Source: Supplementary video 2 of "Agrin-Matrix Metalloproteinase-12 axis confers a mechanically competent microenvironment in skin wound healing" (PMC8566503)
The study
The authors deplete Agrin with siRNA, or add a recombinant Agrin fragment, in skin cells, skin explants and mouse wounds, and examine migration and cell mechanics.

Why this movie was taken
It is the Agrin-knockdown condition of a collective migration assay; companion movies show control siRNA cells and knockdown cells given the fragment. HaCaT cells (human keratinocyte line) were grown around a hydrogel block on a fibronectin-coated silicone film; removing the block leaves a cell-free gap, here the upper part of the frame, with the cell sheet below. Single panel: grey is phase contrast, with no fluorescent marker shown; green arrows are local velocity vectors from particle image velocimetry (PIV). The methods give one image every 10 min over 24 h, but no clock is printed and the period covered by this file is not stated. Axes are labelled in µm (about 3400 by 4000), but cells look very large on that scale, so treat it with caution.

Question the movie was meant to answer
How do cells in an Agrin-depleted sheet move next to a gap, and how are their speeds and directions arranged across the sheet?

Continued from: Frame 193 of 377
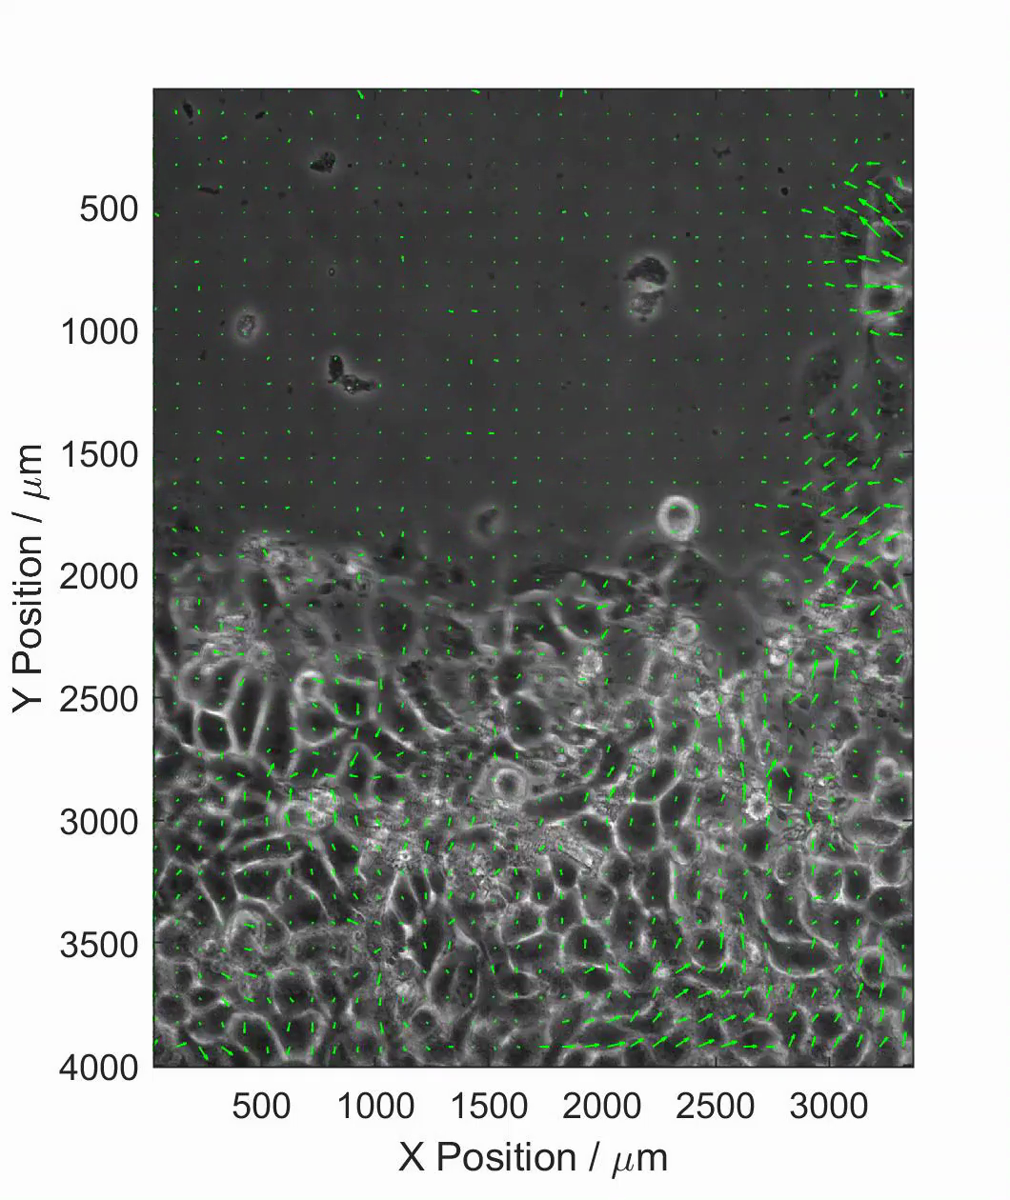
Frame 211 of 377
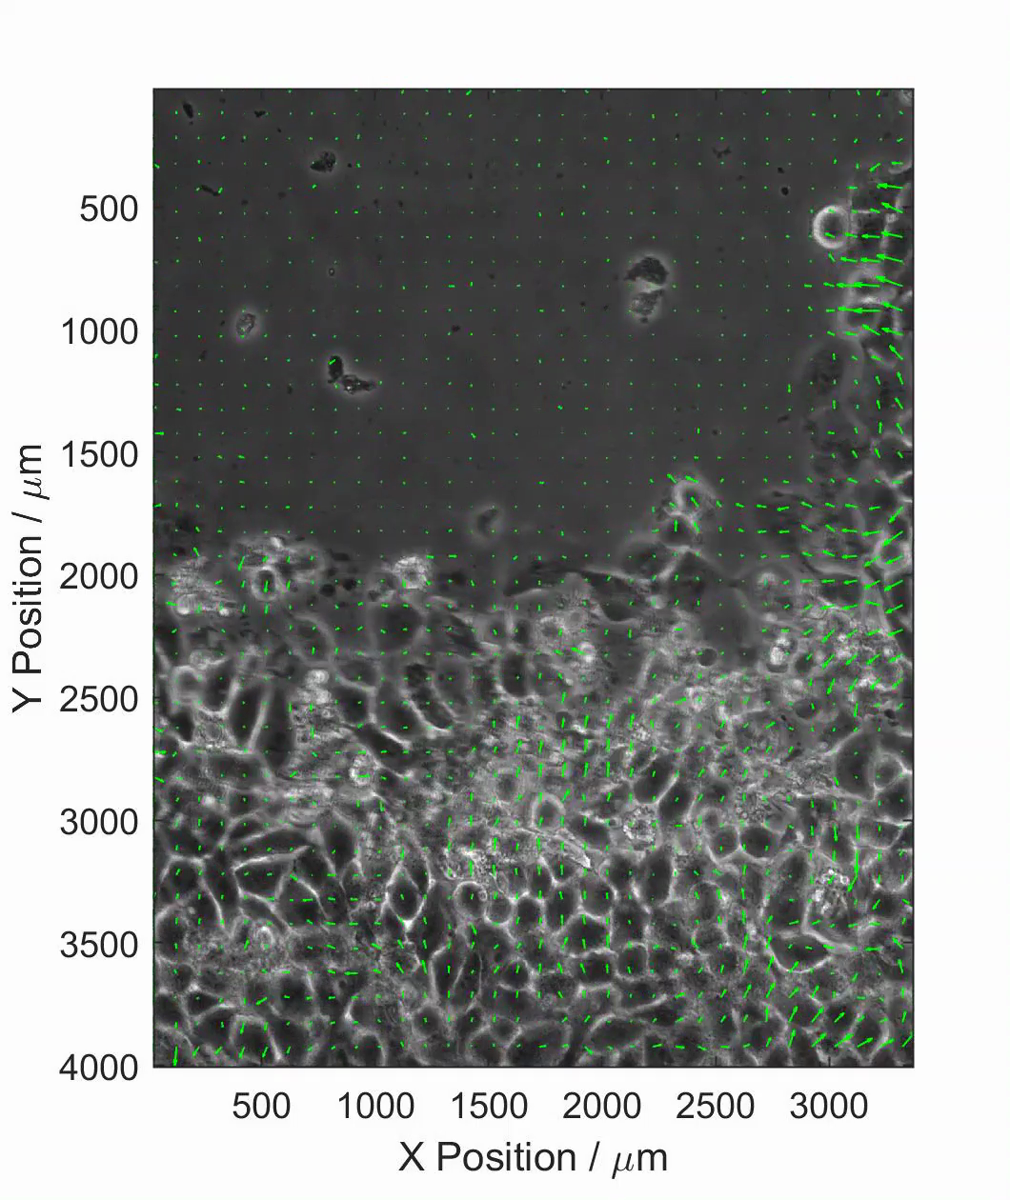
The forward flow has spread from the right flank into the centre of the sheet, so coupling there now spans more rows. Neighbouring cells first moved gapward right of centre, then central cells shifted sideways and obliquely, and now many cells from mid-depth toward the front head gapward at modest speed. The left and the thin main margin still gain almost nothing.

The moving central region is also where more cells look granular and lose their outlines, while the deeper cobblestone keeps sharp borders. Remodelled adhesions or overlapping cells could be letting it flow, though PIV may partly be reading the texture change.

The flanking tongue keeps moving sideways into the gap, and more bordered cells now line its far part, supporting a cohesive layer behind the thin edge.

The rounded marginal cell has given way to two less refractile, adjoining bodies, which favours division over detachment. In the left front rows, a rounded cell has been replaced by small bright fragments, probably by death or extrusion; neither event can be tied to Agrin loss without the control.

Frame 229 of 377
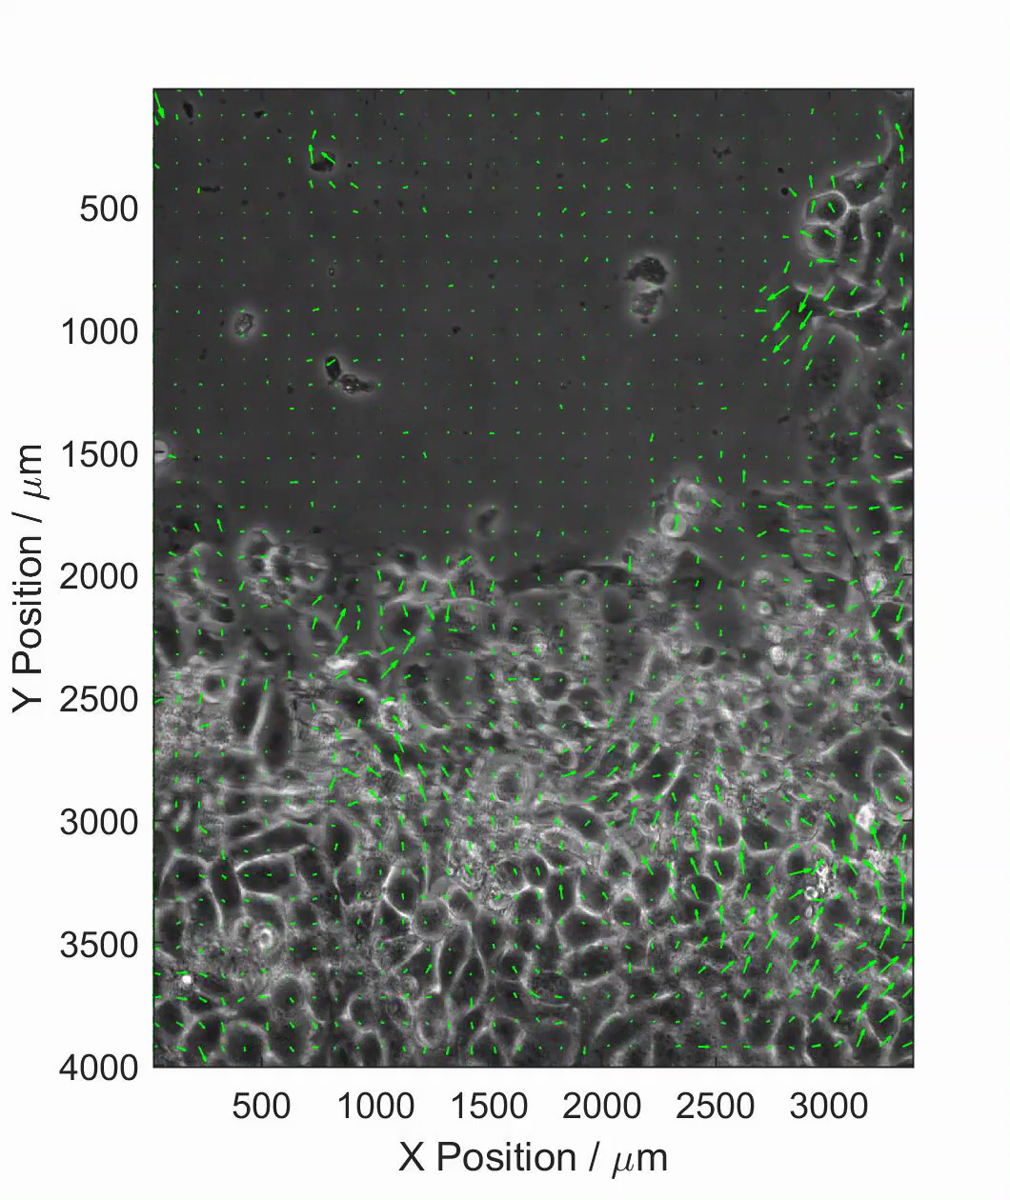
The forward flow reaches the front rows but splits into differently aimed groups. Gapward motion briefly entered the central front, then cells just behind the margin left of centre turned obliquely along it, while those a few rows deeper now slant the other way. The former central stream has slowed and veered sideways. Deep right cells stay the most persistent movers, first heading gapward along the flank, then fanning out obliquely. The main margin still gains almost nothing, so deeper cells are motile behind a front that lacks a shared direction and is losing intact cells.

The sharp-bordered cells of the left-central front have turned granular, extending the change seen centrally. Some have shrunk to bright bodies beside flat, empty-looking patches, which favours dying or detaching cells, although loosened junctions or overlap could explain the blurred borders elsewhere. PIV may partly follow these changes in texture, so the diverging front arrows need not all be migration.

The flanking tongue has become a bordered layer with a thin edge at its tip, which now turns obliquely toward the old sheet's side. The bright, round cell there has given way to flatter, bordered cells, by spreading or division. The marginal pair I called a division remains rounded, suggesting poor respreading if they are daughters.

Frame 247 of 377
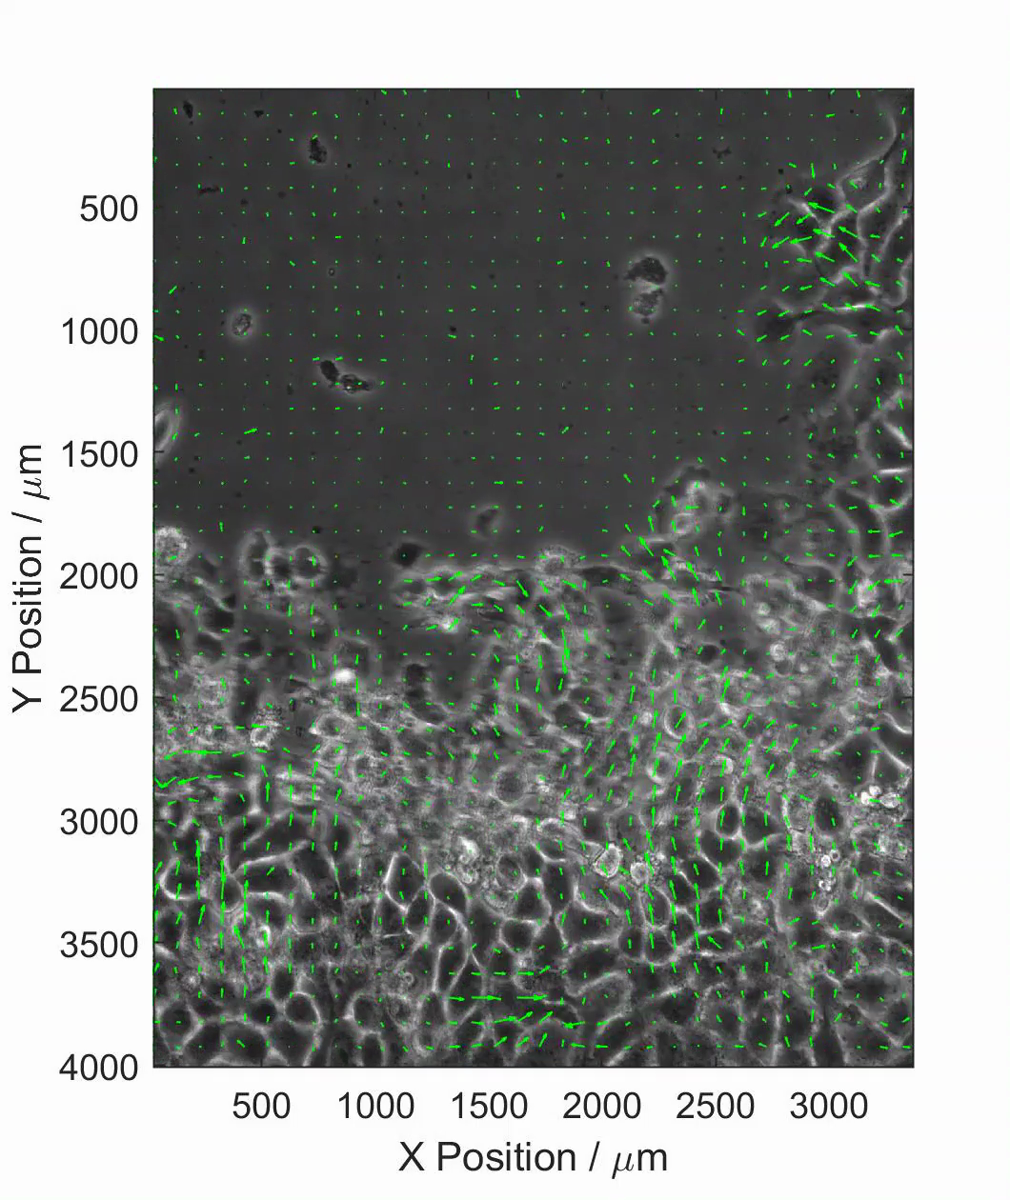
Agrin-depleted cells right of centre now form a continuous gapward stream, while the margin still fails to convert it into sustained advance. The stream is slow, about a tenth of a cell width per image. It began as a narrow deep column and now extends well into the granular front rows, as the deep right flank slows. Deep left cells also turn gapward, but those just ahead shear sideways. Rearward coupling can therefore recover in separate corridors. At the central margin, signals run along the edge, reverse, then split between gapward and rearward as cells there round up and turn granular. PIV is probably reading cell breakdown in part, beside any unstable polarity or weak traction.

The marginal pair still projects into the gap as two rounded bodies, now duller and granular, so the cells have not respread and may be failing. A rounded cell deep in the centre has given way to two bright bodies, probably a division, though their granularity leaves death possible; another near the right flank has fragmented, probably dying.

The flanking tongue's rounded tip cell has become angular as its neighbours push sideways into the gap, so adhesion and spreading still work there.

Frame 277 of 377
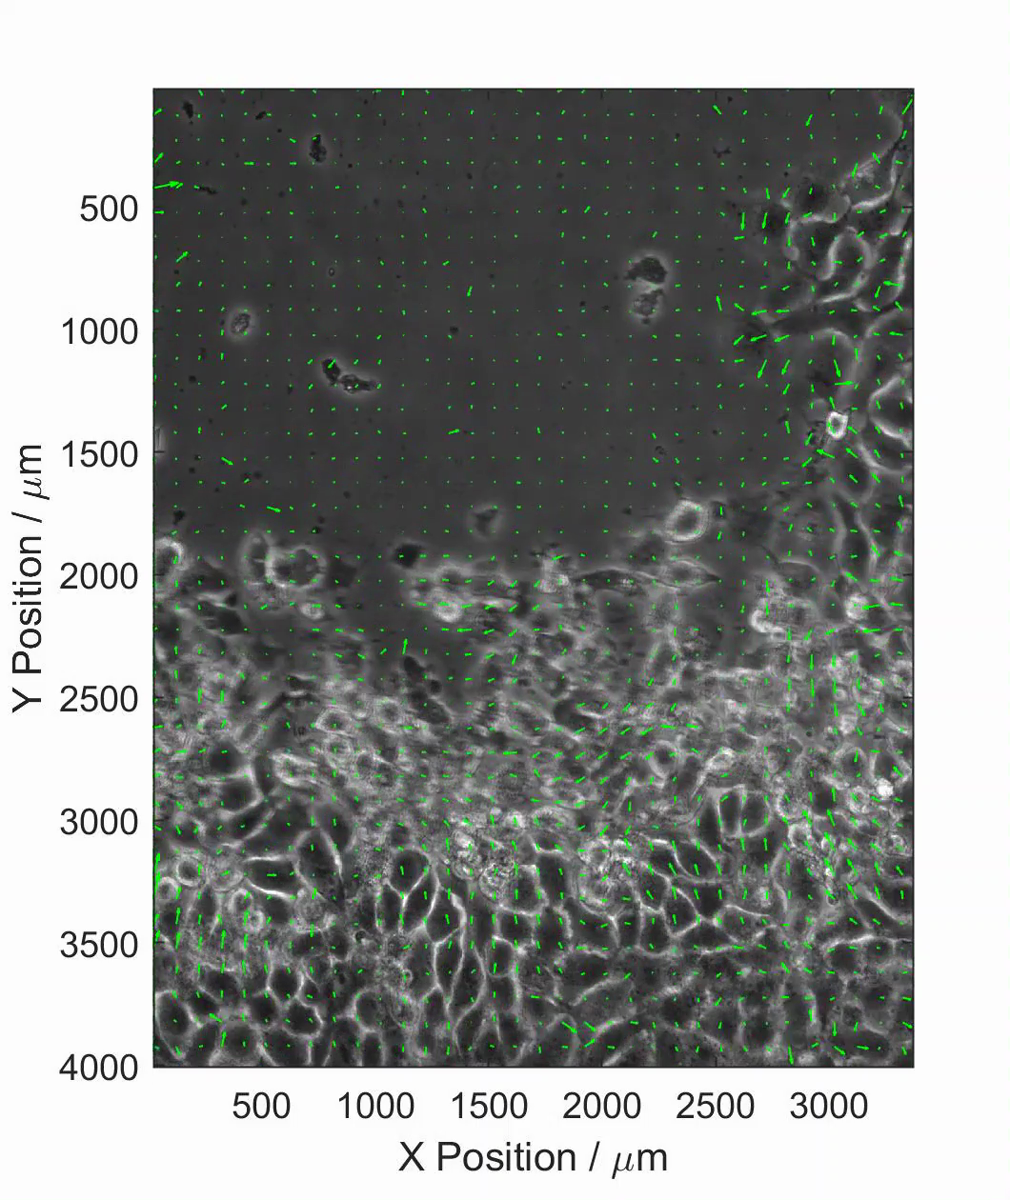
The gapward corridor breaks up, and a new one forms elsewhere without the margin advancing. The right-of-centre stream first turned oblique in the front rows, then nearly stopped. Central front cells next moved obliquely, mostly rearward, before deep central cells briefly drifted gapward and slowed again; now mid-depth cells slide sideways while the right flank still heads gapward. All these shifts are small, a few percent of a cell width per image, because the arrows are drawn long for little displacement. Many deep central cells are elongated along the gapward axis, consistent with tension along these streams. Agrin-depleted cells can thus re-form coupling behind the front; normal pulsatile flow remains possible.

The front rows are falling quiet. Left and central front cells now move less than the rows behind them and change texture less with each image, so active ruffling explains their granular look poorly. Loss of activity, and probably of viability, fits better.

The granular clump projecting from the margin right of centre has given way to one rounded, refractile cell, suggesting lost spreading or mitotic entry rather than a stable leader. The two deep central bodies I favoured as a division have become a granular cluster, so death now seems likelier.

The flanking tongue extends a little further into the gap, with vectors diverging at its edge. A cell has rounded up along its inner border, perhaps to divide.

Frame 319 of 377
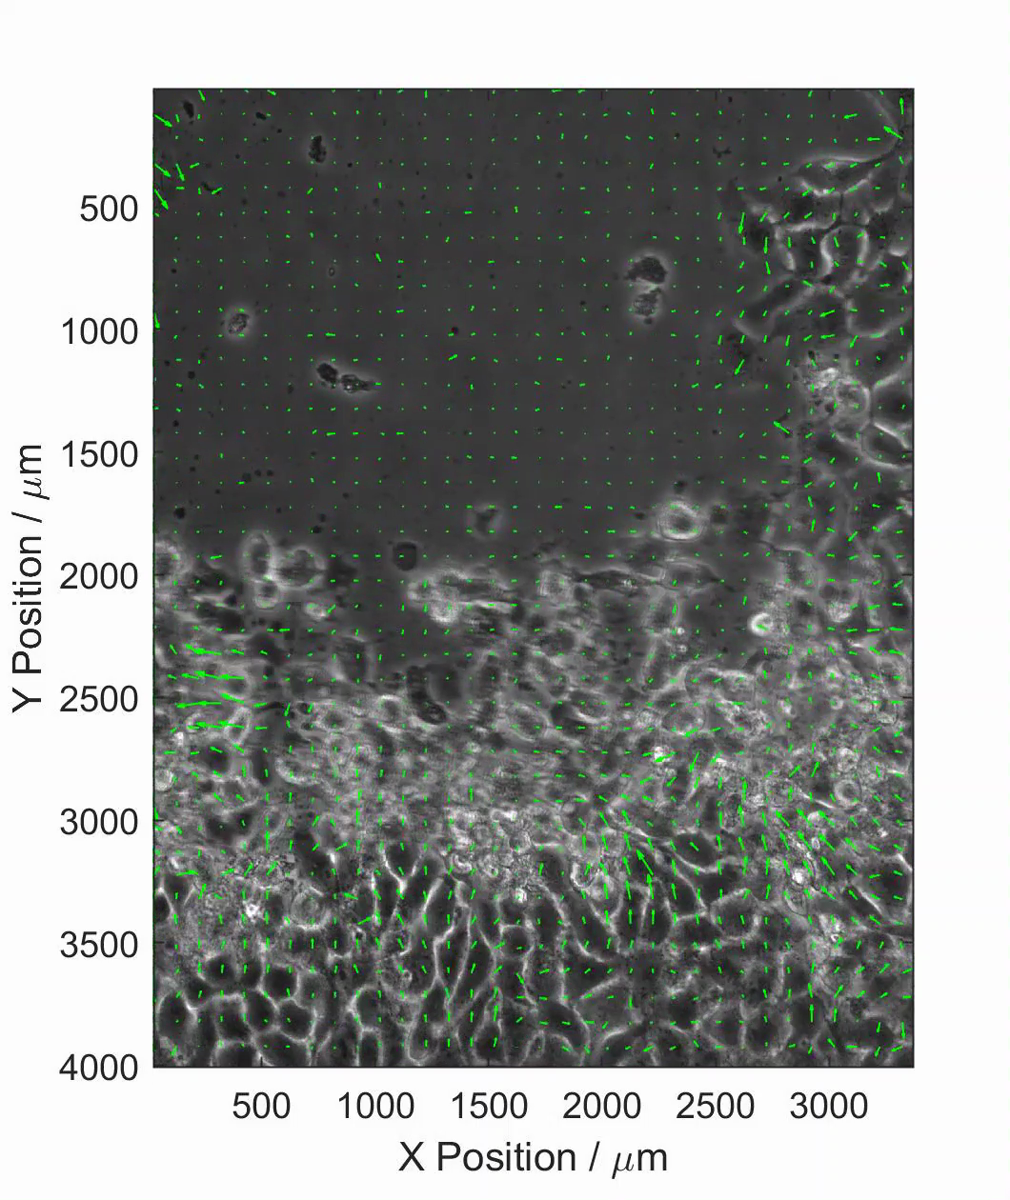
The deep right cells open another slow gapward corridor, and it again fails to move the main margin. They first drift obliquely along the flank, then stream as a narrow column. The flow next spreads into the rows right of centre, slanting as it meets the still front. On the left, cells behind the margin suddenly shear sideways, so the two sides share no heading.

The central front rows have become inert. Their outlines neither shift nor change shape from one image to the next, as unchanging as debris stuck to the bare substrate, while deeper cells keep remodelling. Living cells with merely weak traction should still ruffle and change shape, so these cells are probably dead or dying and form a barrier that rear flow cannot move; no viability marker confirms this.

A granular cluster within the right corridor is drawn into a streak along the flow. The sharp-bordered trio ahead of it and large cells on the left also turn granular, extending cell damage, loosened junctions or overlap rearward.

The rounded marginal cell has stayed round and unchanged, making mitosis unlikely and death or failed spreading more likely. In the flanking tongue, the rounded cell became two bright bodies, then a granular cluster: division followed by spreading, or death. Bordered cells fill more of its far part, with little net gain at the tip.

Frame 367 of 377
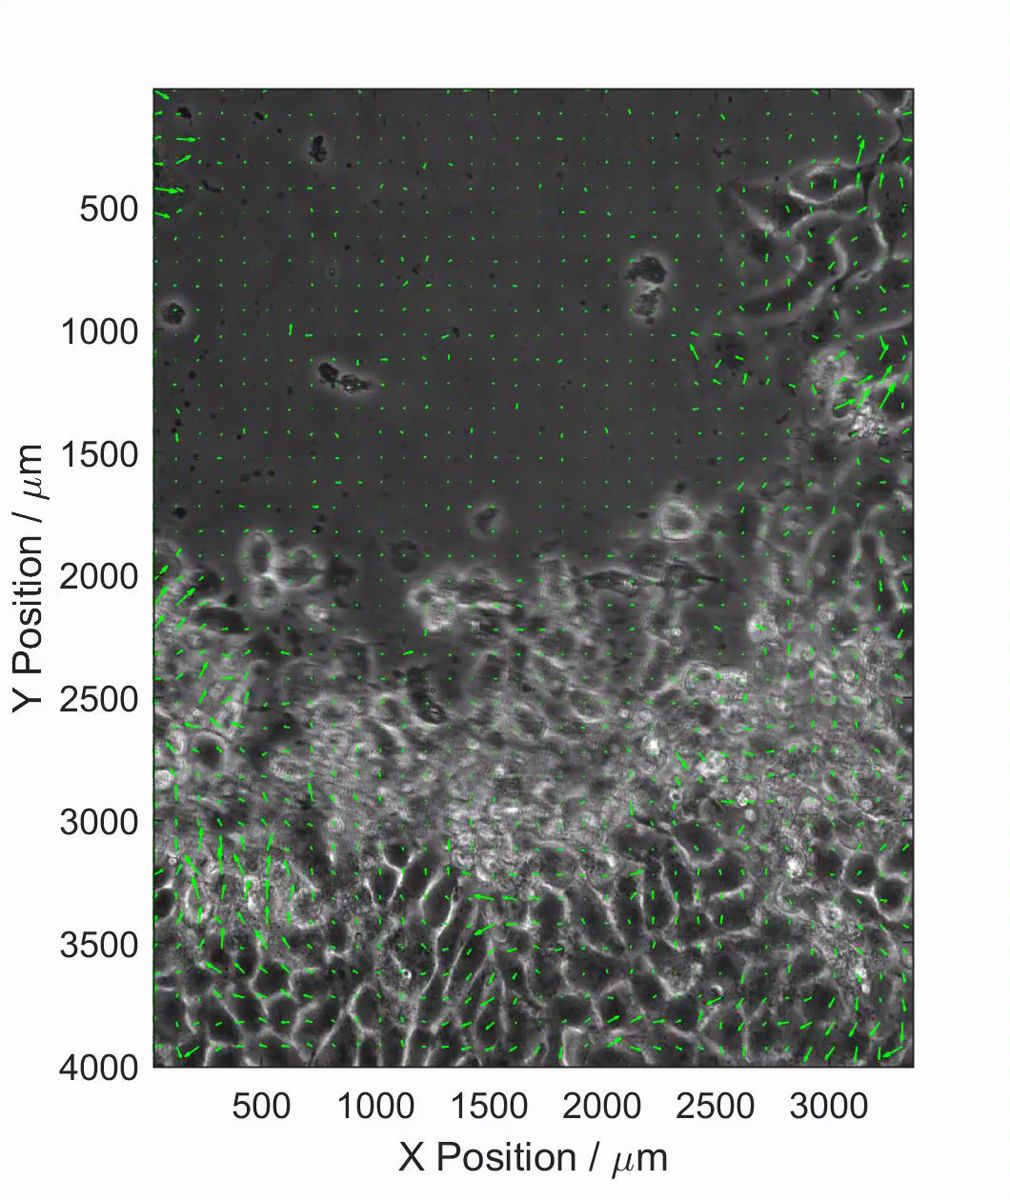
The sheet passes its motion between deep cell groups without moving its margin. The right-of-centre corridor keeps streaming gapward, then weakens, while deep central cells join with a brief gapward pulse. The deepest right cells meanwhile swirl sideways and finally drift partly away from the gap. By now the deep left heads gapward, the fastest group at this moment though it covers only about a seventh of a cell width per image, with cells nearer the margin slanting obliquely. Agrin-depleted cells still generate force and local alignment at the rear, but the central front rows remain inert and cannot steer or pass on this motion. Dense-sheet pulsation could account for the switching of corridors.

The rounded marginal cell is still round, unchanged and in place, strengthening death or failed spreading over mitosis. In the gap, one isolated cell disappears and a similar one appears closer to the left, consistent with the loose attachment I suggested.

The flanking tongue gains little, as inner cells turn along the gap or back. Borders sharpen where it joins the old sheet, suggesting restored cohesion. Another bright granular body beside its earlier cluster makes death or extrusion likelier than successful respreading.

